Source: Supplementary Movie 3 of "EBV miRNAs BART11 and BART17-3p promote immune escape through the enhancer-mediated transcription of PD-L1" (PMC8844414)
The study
The authors work with nasopharyngeal and gastric carcinoma cells and ask whether two EBV-encoded microRNAs, BART11 and BART17-3p, affect the immune checkpoint ligand PD-L1 in tumour cells and the T cells that meet them.

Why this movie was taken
It is the control of a pair. AGS cells (human gastric carcinoma line, EBV-negative) were transfected with negative control; the partner movie uses AGS cells overexpressing the two microRNAs. Tumour cells were stained with the live-cell dye CM-DiI (red) and co-cultured with activated human primary T cells labelled with the live-cell dye CMFDA (green) at 1 tumour cell to 10 T cells. Green is used as the sign of surviving T cells; bright field (grey) shows all cells, living and apoptotic. Single panel, red, green and bright field superimposed, followed live on a high-content screening system. Magnification given as ×400 for the matching figure; no scale bar or clock in the frames, and the frame interval is not stated.

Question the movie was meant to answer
How does the state of the T cells, read from their green signal, behave over time beside control tumour cells?

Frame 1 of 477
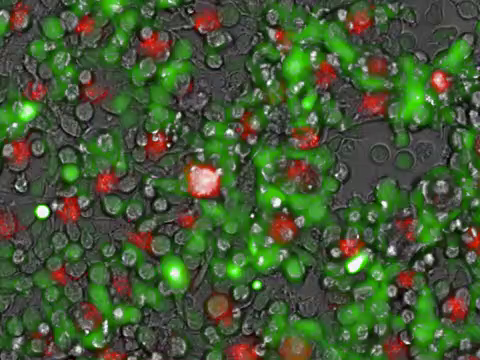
Activated human T cells are crowded onto a layer of control AGS gastric carcinoma cells, so the tumour–T cell encounter is already under way. Normally, a T cell that recognises a tumour cell forms a synapse and delivers perforin and granzymes, while PD-L1 on the tumour cell can engage PD-1 and dampen T cell signalling, function and survival. AGS cells lack EBV, and these carry only negative control, so the movie sets the baseline for T cell persistence without the added viral microRNAs.

CMFDA becomes fluorescent after esterase cleavage and stays in cells with intact membranes; here it marks many T cells, singly and in dense patches around CM-DiI-labelled tumour cells, which suggests that much of the T cell population is viable. Retention is uneven, though: many small round cells are dim or unlabelled, through death, dye loss or poor loading, and dark granular clumps are probably dying cells or debris. Some broad, elongated CMFDA areas look too large for single T cells and may be packed or overlapping cells, or AGS cells that picked up dye. The few cells with both signals could be overlap, dye transfer or engulfment. Contact alone does not show killing; the test is whether CMFDA is kept from here.

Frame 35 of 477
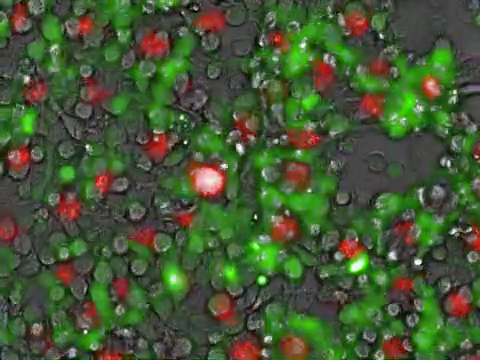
Most CMFDA-labelled T cells keep their dye over this interval, so the control co-culture shows no wholesale loss of membrane integrity. The signal is slightly weaker in several cells and patches, but slow dye leakage, bleaching or softer focus could explain that as well as early damage. One intensely labelled round cell at the left disappears between frames 18 and 24. It may have lysed or simply floated off, since no remnant shows which.

The clearest change is at the cell-free gap, where an extended CMFDA-positive group draws into a compact mass around a bright CM-DiI-labelled tumour cell and takes in a small round neighbour early on. T cells clustering on a target, or retraction of an adherent cell that picked up dye, could both do this. Other tumour cells mostly hold their positions. The brightest one looks less angular by the end, perhaps the start of rounding, but contact-dependent killing is not yet demonstrated.

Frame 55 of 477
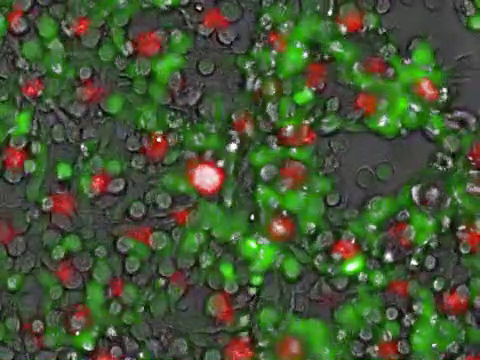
Most CMFDA-labelled T cells still keep their dye, so the control population remains largely intact, with losses confined to individual cells. The clearest is a very bright round cell in the lower left: it dims modestly, then its signal disappears abruptly between frames 52 and 55, leaving a weakly CM-DiI-labelled cell at or beside its position. Sudden membrane rupture would release the dye this way, but detachment would look the same.

The cluster at the gap stays gathered around its tumour cells, and its edge now resolves into rounded lobes. This favours several T cells packed on targets over one retracting cell, although blebbing or sharper focus could contribute. The brightest tumour cell is rounder, and another below and to its right has become compact with a bright centre. That would fit weakening adhesion or early injury, but both keep CM-DiI, which labels membranes and cannot show viability, so killing remains unproven.

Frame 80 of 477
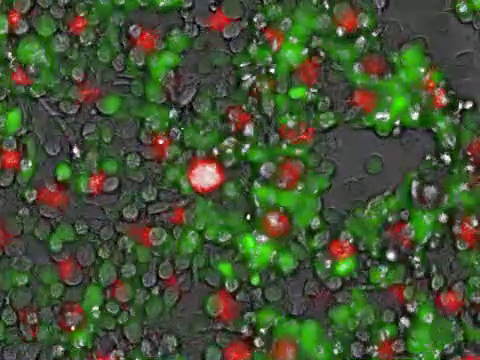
Most CMFDA-labelled T cells still hold their dye, but a slow loss is now measurable: the field's CMFDA is about an eighth below its starting level, and the lower-left cells, away from the dense groups, have lost about a quarter. That is too even for a burst of killing and could be leakage or bleaching. The intensely labelled cell pressed against a tumour cell below and to the right of centre becomes compact and rounder by frame 80, yet its CMFDA falls by only about a sixth, so its membrane is probably intact.

The stronger hint of injury is in a target. Within the T cell cluster at the gap, the CM-DiI-labelled tumour cell at the outer edge changes from compact to elongated and irregular by frame 57, with refractile bodies against its outer side, and lies in separate pieces by frame 80. Apoptotic fragmentation after T cell attack would fit, though T cells overlying it or splitting of its label could look similar. Just beyond it, an unlabelled cell gives way to small refractile bodies, probably debris. The brightest tumour cell remains whole, so its rounding has not led to visible break-up.

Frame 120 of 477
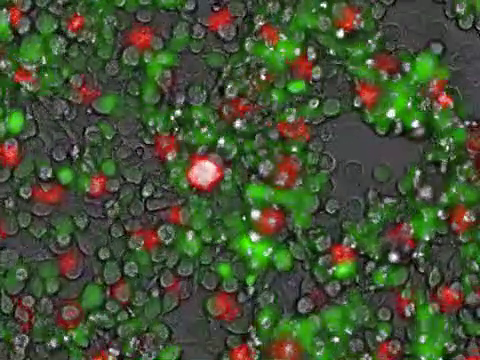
CMFDA keeps declining slowly, to about three-quarters of its starting level, and the broad labelled patches are breaking up. Along the lower and left margins of the gap, a continuous CMFDA area gives way to separate, dimmer round cells, some unlabelled, and pale round outlines appear on the bare substrate there. T cells may be dispersing and rearranging, adherent dye-bearing cells may be rounding or dying, or some cells may be losing dye. The lone labelled cell in the gap keeps its round outline but loses about a third of its signal by frame 104 with no tumour cell touching it, so some dye is lost by leakage or bleaching without contact. The recording repeats one image between bursts, so apparent stillness says nothing about cell speed.

The intensely labelled cell against its tumour target stays as bright as before, so contact has not yet cost it its dye. The "bright centre" of the compact tumour cell now seems to have been an overlying refractile cell, since one lies beside it from frame 100. The suspected fragmenting target remains in two closely apposed pieces without dispersing, so apoptosis there is still unproven.

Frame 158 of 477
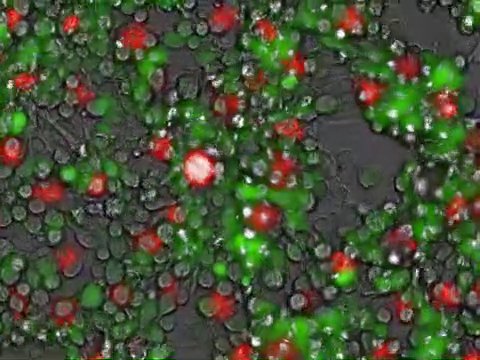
The control T cells' CMFDA has fallen to about 70% of its starting level, and cell cover around the gap is thinning. After frame 133 the gap opens upward, beside the cluster, where small cells and debris had bridged it, and its lower margin becomes sparse, leaving faint round outlines. T cells may be moving away or detaching, while pale outlines could be lysed ghosts or flattened, out-of-focus cells. The lone cell in the gap keeps its outline and changes little here, so its earlier dimming is not a rapid collapse. An intensely labelled cell near the upper tumour cells becomes rounder and loses about a quarter of its signal by frame 158, through early leakage or a change of shape.

Small, brightly refractile round bodies begin to multiply, mainly in the crowded areas; they may be T cells rounding up or stacking above the layer, or shrunken dying cells. The cluster holds together with its targets, consistent with sustained T cell–tumour contact. The supposed fragmenting target now appears as one compact body, so its earlier separation was more likely overlying cells or uneven label than apoptosis. The brightest tumour cell remains rounded and intact, so there is still no clear killing.

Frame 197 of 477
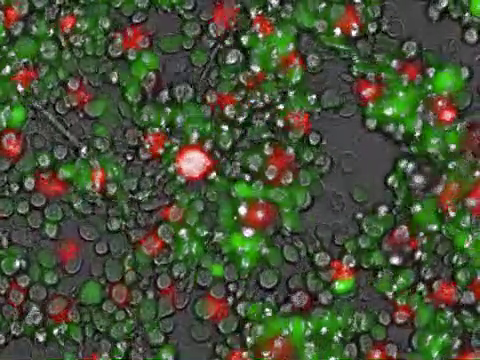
Damage now looks clearer in single T cells. The intensely CMFDA-labelled cell near the upper tumour cells stretches out and loses more than half of its remaining signal between frames 174 and 194, leaving a pale, granular body in place. Because it fades where it sits, leakage through a failing membrane fits better than detachment, though thinning as it spreads could contribute. The lone cell in the gap fades further but does not disappear, while the intensely labelled cell on its tumour target stays bright. Field-wide CMFDA is about two-thirds of the start, and only half in the sparse lower-left region, so loss is uneven.

Small, brightly refractile bodies increase by about half, most of them in the crowded regions; rounding, stacking or death could produce them. Above the brightest tumour cell, a broad, pale round cell contracts into a smaller refractile body between frames 184 and 197; apoptotic shrinkage is plausible. A refractile cell at that tumour cell's far side breaks into faint granules by frame 197. The tumour cell itself stays intact, so killing of a labelled target is still unproven. At the left, another target narrows abruptly by frame 184; it may be deforming or partly covered.

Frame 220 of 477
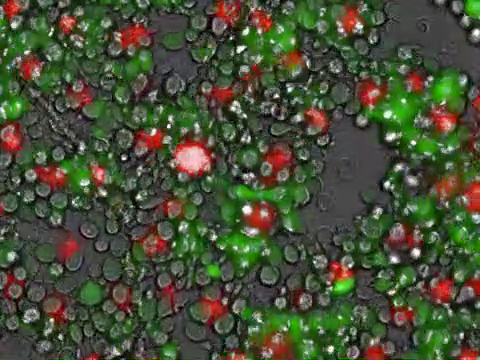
The main change is movement, while CMFDA drifts down to about 60% of its starting level. Small round cells, mostly dim or unlabelled and probably T cells, now crowd the upper neck of the gap, where only two flattened pale cells had lain through frame 214. This suggests that part of the earlier thinning there was cells moving away rather than dying, although passive drift could also carry them in. A CM-DiI-labelled tumour cell on the gap's left margin advances toward the open space and becomes more compact, moving over a third of a tumour-cell diameter, mostly after frame 216. It may be migrating or being pushed, or losing adhesion.

By frame 201 the lone CMFDA cell lies nearer the right margin and has lost about another third of its signal, while its faint outline persists. Slow dye loss from an attached cell fits better than rupture. T cells remain gathered on their targets in the cluster, and the intensely labelled cell against its target is undiminished. The brightest tumour cell stays whole, its newly scalloped edge lined by small refractile cells, so killing remains unproven.

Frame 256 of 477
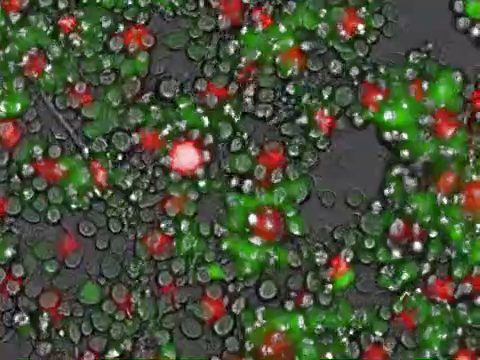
Local rearrangement opens bare substrate between cells, while CMFDA continues its slow decline to somewhat under 60% of the start. One patch appears above the central tumour cells by frame 238 and enlarges, and another clears beside the labelled group below them, without visible bursting of a bright T cell. Dispersal or detachment therefore fits better than lysis. A small cell near the upper patch loses its tapered tail and becomes compact, as a motile lymphocyte might when it stops, though it could be contracting under stress.

The tumour cell enclosed by CMFDA-labelled cells becomes rounder and shifts slightly, suggesting reduced spreading or crowding by its neighbours. The target on the gap's left margin narrows and becomes ragged, and advances another third of a tumour-cell diameter into the open neck, mainly by frame 239. Crawling would explain both the shape and the progress, although early injury or overlying cells are possible. Small round cells, probably T cells, border the brightest tumour cell, so its scalloped edge was probably contact or overlap. It remains whole, and killing is still unproven.

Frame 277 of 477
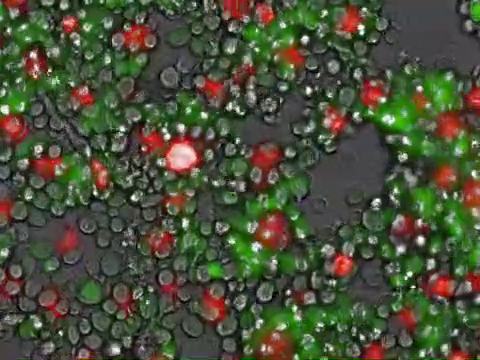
The control co-culture loses one of its most persistent T cells. The intensely CMFDA-labelled cell against the tumour target near the gap's lower edge is bright at frame 256, half as bright in the same place at 257, and essentially unlabelled within the next image or two; the signal does not return. Loss in one cell while neighbours keep their dye argues against bleaching, and dimming in place favours leakage through a damaged membrane over simple detachment, although no clear ghost remains. Its partner keeps CM-DiI and looks compact, so in this pair the T cell signal, not the target, was lost.

Elsewhere loss is uneven: field CMFDA is just over half of the start, but the sparse lower-left region retains only about a third. In the upper left, refractile bodies roughly double among dye-bearing cells. The bare patch above the central tumour cells widens as small cells and debris clear, leaving a granular, possibly apoptotic body at its border. Around the enclosed tumour cell, CMFDA cover thins on one side, mainly by frame 277. That tumour cell is broader and more angular again, so its rounding was not progressive. The brightest target remains whole, with small cells lining its edge.

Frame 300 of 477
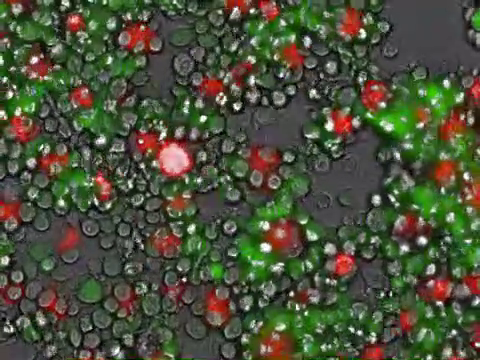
Tumour cells are clearly motile in this control, and T cell dye loss is slow: CMFDA is almost level at just over half of the start. The target on the gap's left margin moves about half a tumour-cell diameter into the open neck, and looks compact and brighter rather than ragged, so the earlier apparent injury has not progressed to break-up. The enclosed tumour cell also moves toward the gap and looks rounder, while its CMFDA-labelled neighbours stay packed around it. The two differ in direction from the brightest tumour cell, which shifts away from the gap, stays whole and is almost circular again, so a shift of the field cannot explain them. The stillness until frame 294 is a repeated image and does not mean that cells paused.

The lone weakly labelled cell in the gap persists, fainter. The granular body above the central bare patch is no longer distinct, and smooth round refractile cells occupy its place; my suggestion that it was apoptotic is now less secure. A thin pale outline appears on the bare substrate beside them by frame 299, possibly the ghost of a dead cell. Killing of a labelled target remains unproven.

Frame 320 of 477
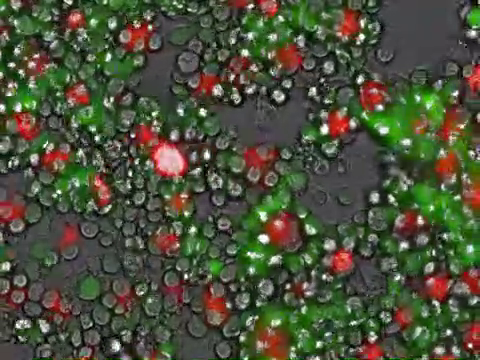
CMFDA holds at about half of its starting level, including in the dense group around the enclosed tumour cell and in the small, intensely labelled cell beside it, so there is no sign of collective dye loss. All change is packed into the images between frames 315 and 320, because the frames before them repeat one image.

The clearest event is in the bare patch above the central tumour cells. A pale, thin-outlined cell at its edge, with no evident CMFDA, is still a ring at frame 317 and breaks into faint granular traces by frame 320. Final disintegration of an already dead cell fits best, because the remnants stay in place; it says nothing about healthy T cells.

Between this patch and the brightest tumour cell, small cells and granular debris also change places, probably through T cell movement or drift. The brightest target becomes oval and slightly angular again, and continues to shift away from the gap, but stays whole; its shape keeps reversing, which argues against steady progression to death. Killing remains unproven.

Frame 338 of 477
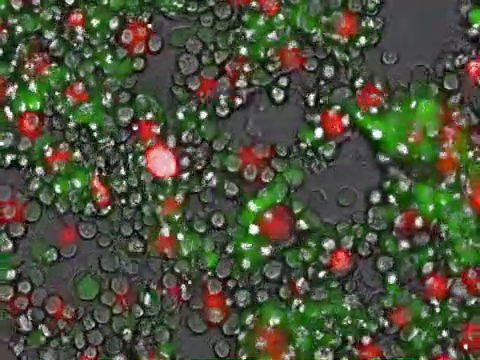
CMFDA stays near half of its starting level, and the lone cell in the gap shows how a T cell can lose dye without leaving. Its signal is now about a fifth of what it was at the beginning, but it has not fallen since frame 320; only its round outline has become clearer, with a trace of dye inside. Slow leakage from an attached, probably dying cell fits, though bleaching contributes in every cell. Beside it, a second pale outline with granular contents empties to a thin arc by frame 338, as expected of a breaking ghost. These are isolated cells, so they say little about T cells on targets.

Small cells and debris also clear from the gap's upper part, and refractile cells beside the brightest tumour cell give way to a dark granular clump, possibly dying cells or debris. The enclosed tumour cell looks smooth and round as the granular edge over it recedes, so a neighbour probably moved off or focus changed. Its CMFDA-labelled neighbours remain packed around it. The brightest target becomes distinctly oval and continues to shift away from the gap but stays whole; killing remains unproven.

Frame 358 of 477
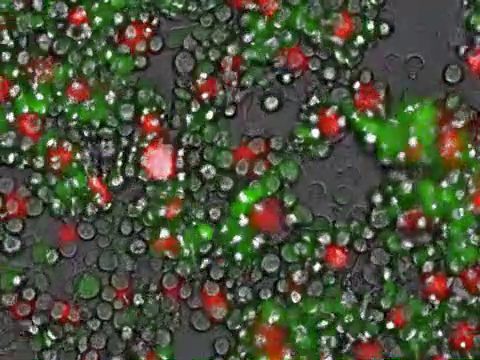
The control co-culture still contains an intact and probably motile T cell. The small, intensely CMFDA-labelled cell beside the group around the enclosed tumour cell moves upward past its unlabelled neighbours in steps from frame 338 to 358, keeping its dye and becoming rounder. Movement relative to that tumour cell argues against a shift of the whole field. Crawling fits this retained dye and stepwise path, although neighbours could be pushing it. The labelled chain on the tumour cell's gap side also persists, so there is no wave of T cell dye loss.

In the gap, the former lone cell remains only a pale ring, which supports dye loss without detachment. Above it, a small granular cell with little CMFDA gives way to pale outlines by frame 355, probably as its contents empty, though flattening or focus could look the same.

The brightest tumour cell broadens and its upper edge blurs at frame 358, while dark granular material collects nearby. It keeps a continuous body, so killing remains unproven.

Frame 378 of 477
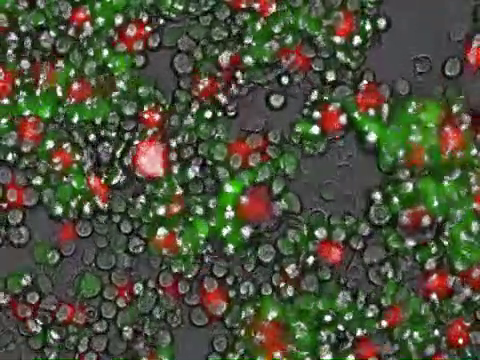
The intensely CMFDA-labelled T cell beside the enclosed tumour cell stays alive by the dye test. It ends its upward course, then shifts sideways and looks broader by frame 378 as its refractile centre goes, but its CMFDA signal is essentially unchanged. Flattening or a focus change fits better than leakage. The labelled chain on the enclosed tumour cell draws into a more compact group while that tumour cell moves away from the gap, so part of the apparent fading there is rearrangement. Across the field CMFDA is about half of its starting level, and it is very low in the lower-left region, so loss remains patchy.

Death is more convincing in an unlabelled cell between that chain and the brightest tumour cell. Its rounded, granular body turns lobed by frame 361, then becomes irregular and gives way to a dark clump between frames 375 and 378. This sequence resembles apoptotic blebbing and break-up, but the cell's identity and the cause are unknown.

In the gap, pale ghost-like outlines fade or shift, leaving fragments. The brightest tumour cell has a clear upper edge again, so its earlier blurring was not break-up.

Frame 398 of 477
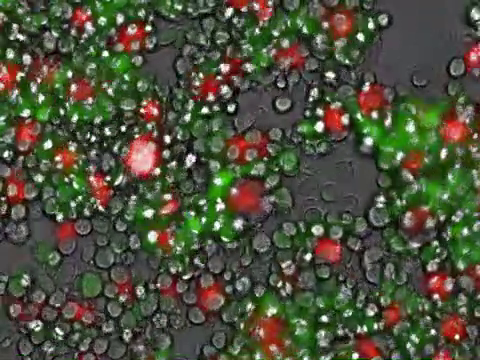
The control T cells' CMFDA is now just under half of its starting level, but what remains is concentrated in intact cells within the groups. The small, intensely labelled cell beside the enclosed tumour cell stays bright through frame 398. It also shifts together with its tumour partner, mostly after frame 395, suggesting that the pair was carried along or remains attached. In the cluster at the gap, the broad CMFDA cover becomes more broken and weaker in places, through dispersal, dye loss or bleaching.

Small, brightly refractile bodies are now several times as numerous as early on, with the densest group among dye-bearing cells at the upper left. Because they gather there while the smooth, unlabelled cells of the lower left have few, a uniform focus change cannot explain them; stacked or rounded T cells fit, though some may be dying.

Among unlabelled cells, the dark clump beside the brightest tumour cell gives way to a compact refractile body by frame 395. Condensing apoptotic remains would fit, though an intact neighbour could have moved there. In the upper open area, a granular ring is replaced by a thin crescent, which may be a ghost or a round cell seen only in part. The brightest tumour cell becomes oval but stays whole, so killing remains unproven.

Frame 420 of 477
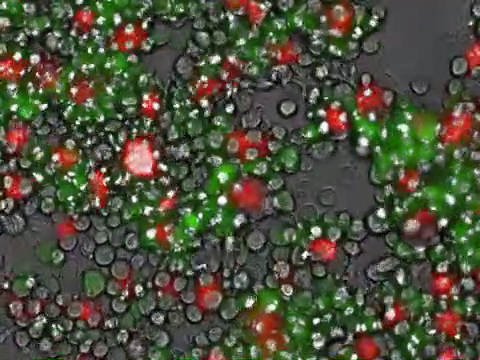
CMFDA falls slightly, to about 45% of its starting level, and the recorded change is again rearrangement. The apparent stillness through frame 414 is a repeated image, so no pause in movement can be inferred. The small, intensely labelled cell beside the enclosed tumour cell is as bright as it was before its migration. The labelled chain beside that tumour cell is weaker and more broken than at frame 398, through dispersal, dye loss or focus.

Cells that were already dead are probably being cleared from the gap, where most pale arcs disappear by frame 420, leaving one round outline, as if ghosts disintegrated or drifted off. In the upper open area, however, the crescent persists and its body becomes fuller, so it was probably a round cell only partly resolved, not a vanishing ghost.

Among targets, one within the cluster becomes more compact and less overlaid by CMFDA, consistent with T cells shifting off it. The large CM-DiI-labelled cell on the gap's right now shows its dye mainly on one side of a round grey body; injury or an overlying cell could do this. A broad CM-DiI-labelled body near the lower margin resolves into two lobes; separating neighbours, overlap or early fragmentation could explain it. The brightest tumour cell turns angular again but stays whole, so killing remains unproven.

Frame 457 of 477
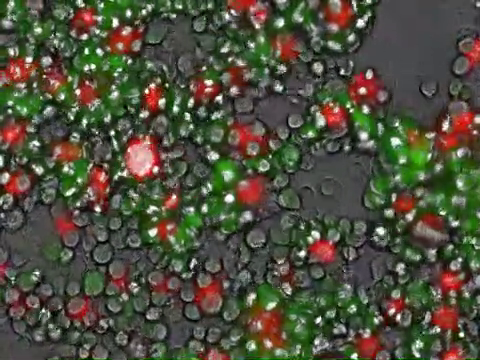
A migrating T cell that had kept its dye begins to lose it. The small, intensely CMFDA-labelled cell beside the enclosed tumour cell is bright through frame 454, then broadens and drops by nearly a third over the next two images, by frame 457, without moving. Early membrane leakage would fit; flattening or focus could contribute. Across the field CMFDA is now about 40% of its starting level and clear in only about a quarter of the cell-covered area. In the cluster at the gap it is uneven, with bright groups separated by darker spaces, through dispersal or patchy dye loss.

Unlabelled cells change too. By frame 439 the elongated granular cell below the gap's right corner is no longer in place, through disintegration, detachment or movement. The round cell in the upper bare patch probably moves to the patch's margin, where a smooth round cell now sits. A second pale outline joins the one in the gap, so ghosts are not simply being cleared.

On the gap's right, the large CM-DiI-labelled cell still shows its dye mainly as a cap beside a broad grey body; injury or an overlying cell is possible. The lobes near the lower margin again blend, making fragmentation there less likely. The brightest tumour cell is smoothly oval and whole, so killing remains unproven.

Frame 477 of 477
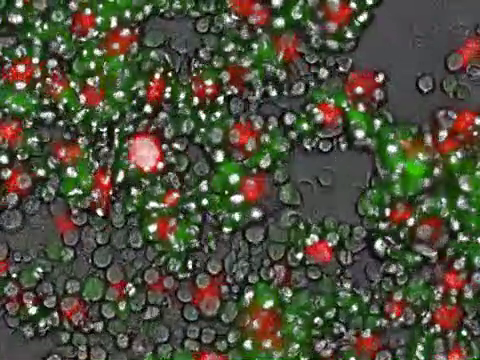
The control T cells end the movie with CMFDA at about 40% of its starting level, still clear in roughly a quarter of the cell-covered area. The small, once intensely labelled cell beside the enclosed tumour cell becomes broad and dim, about 40% below its level at frame 420, so late leakage is likely, although some dye remains. The round, weakly labelled cell at the gap's upper-left margin is lost from its place between frames 470 and 474, leaving bare substrate, through movement into the adjoining group, detachment or lysis. The two pale outlines in the gap remain, probably as attached ghosts.

On the gap's right, the large CM-DiI-labelled target now shows dye along two sides of a smaller grey granular body, which suits an overlying cell better than injury. The brightest tumour cell turns broader and more angular but stays whole.

Overall, this control shows gradual, uneven CMFDA decline with isolated T cell losses and no collective collapse: the lower-left region keeps about a quarter of its signal, the upper left more than half. Refractile round bodies have become several times more numerous. In another cell type labelled with CMFDA and under no immune attack, fluorescence fell by 69% in a week [PMC6593614], so leakage and bleaching may account for much of the loss. Tumour killing remains unproven, and any microRNA effect needs the partner movie.

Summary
Activated T cells meet tumour cells by close contact. They can kill through perforin and granzymes, and PD-L1 on the target can restrain them through PD-1; this movie images neither pathway directly. At frame 1, CMFDA marks T cells in dense groups around CM-DiI-labelled AGS cells. The field's CMFDA then declines smoothly, to about 72% of the start at frame 158, 55% at 277, 49% at 378 and 40% at 477. Loss is uneven: about a quarter of the signal remains in the lower-left region and more than half in the upper left. A few intensely labelled cells vanish between neighbouring images (by frames 20 and 55), others dim in place (174–194, 256–259, and partly after 454), and an isolated one fades gradually to about a fifth of its signal by frame 304 and leaves an outline. Small refractile round bodies become several times more numerous, mostly after frame 120. Most CM-DiI-labelled cells persist, and several suspected injuries proved to be overlap or reversible shape change. An unlabelled cell blebs and breaks up, apoptosis-like, by frame 378. The file holds about 95 distinct images, in bursts of four followed by repeats, and the interval is unknown, so neither stillness nor rates can be read from frame numbers.

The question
The movie answers partly. Beside control tumour cells, the T cells' CMFDA signal declines gradually and unevenly but is not lost: about 40% remains at frame 477, with no collective collapse. Read as the authors use it, some T cells survive to the end while many lose signal. The reading is limited because bleaching, leakage, dispersal and focus also reduce CMFDA, some small cells were dim from the start, and some broad labelled areas may not be T cells. One round labelled cell in the lower left that stays put and intact loses nearly half its signal between frames 114 and 477, so loss of dye need not mean death. In CMFDA-labelled mesenchymal stem cells, without T cells, fluorescence fell 69% in seven days [PMC6593614]. In the partner movie, measured the same way, CMFDA falls by about 99%; the HONE1 pair behaves similarly, with about 30% lost in the control and 99% with the microRNAs. That contrast agrees with poorer T cell persistence beside microRNA-expressing tumour cells, but it is one field each with unknown exposure and display settings, and it does not show that PD-L1 is the cause.

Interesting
1. CMFDA loss takes three forms: abrupt disappearance (by frames 20 and 55), dimming in place over one or a few images (174–194 and 256–259), and slow fading with a lasting outline (from frame 84, outline still there at 477). These may be detachment or rupture, membrane leakage, and slow leakage or bleaching. I am moderately sure of the patterns, not the causes. Test with a membrane-impermeant death dye, a caspase reporter and T cell-only wells.

2. Late CMFDA is concentrated in crowded groups on tumour cells, where refractile bodies also multiply, while the lower-left region holds many smooth, unlabelled round cells (frames 378, 477). Crowding might support survival, or stacked cells might simply look brighter; the refractile bodies may be rounded T cells or dying ones. Confidence in the regional contrast is high, in its cause low. Test with confocal stacks, viability dye and varied T cell density.

3. Control tumour cells move under T cell contact. The brightest one repeatedly rounds and spreads while travelling away from the gap, about one and a half of its own diameters after allowing for field drift (frames 134–434), which halves its distance to a CM-DiI-labelled neighbour at its left. Another crosses the neck of the gap in the opposite direction by nearly two such diameters (154–300). Opposite directions rule out field drift, so these cells are probably alive and crawling, though pushing by neighbours is possible. Test by tracking AGS cells with an actin reporter and caspase sensor, with and without T cells.

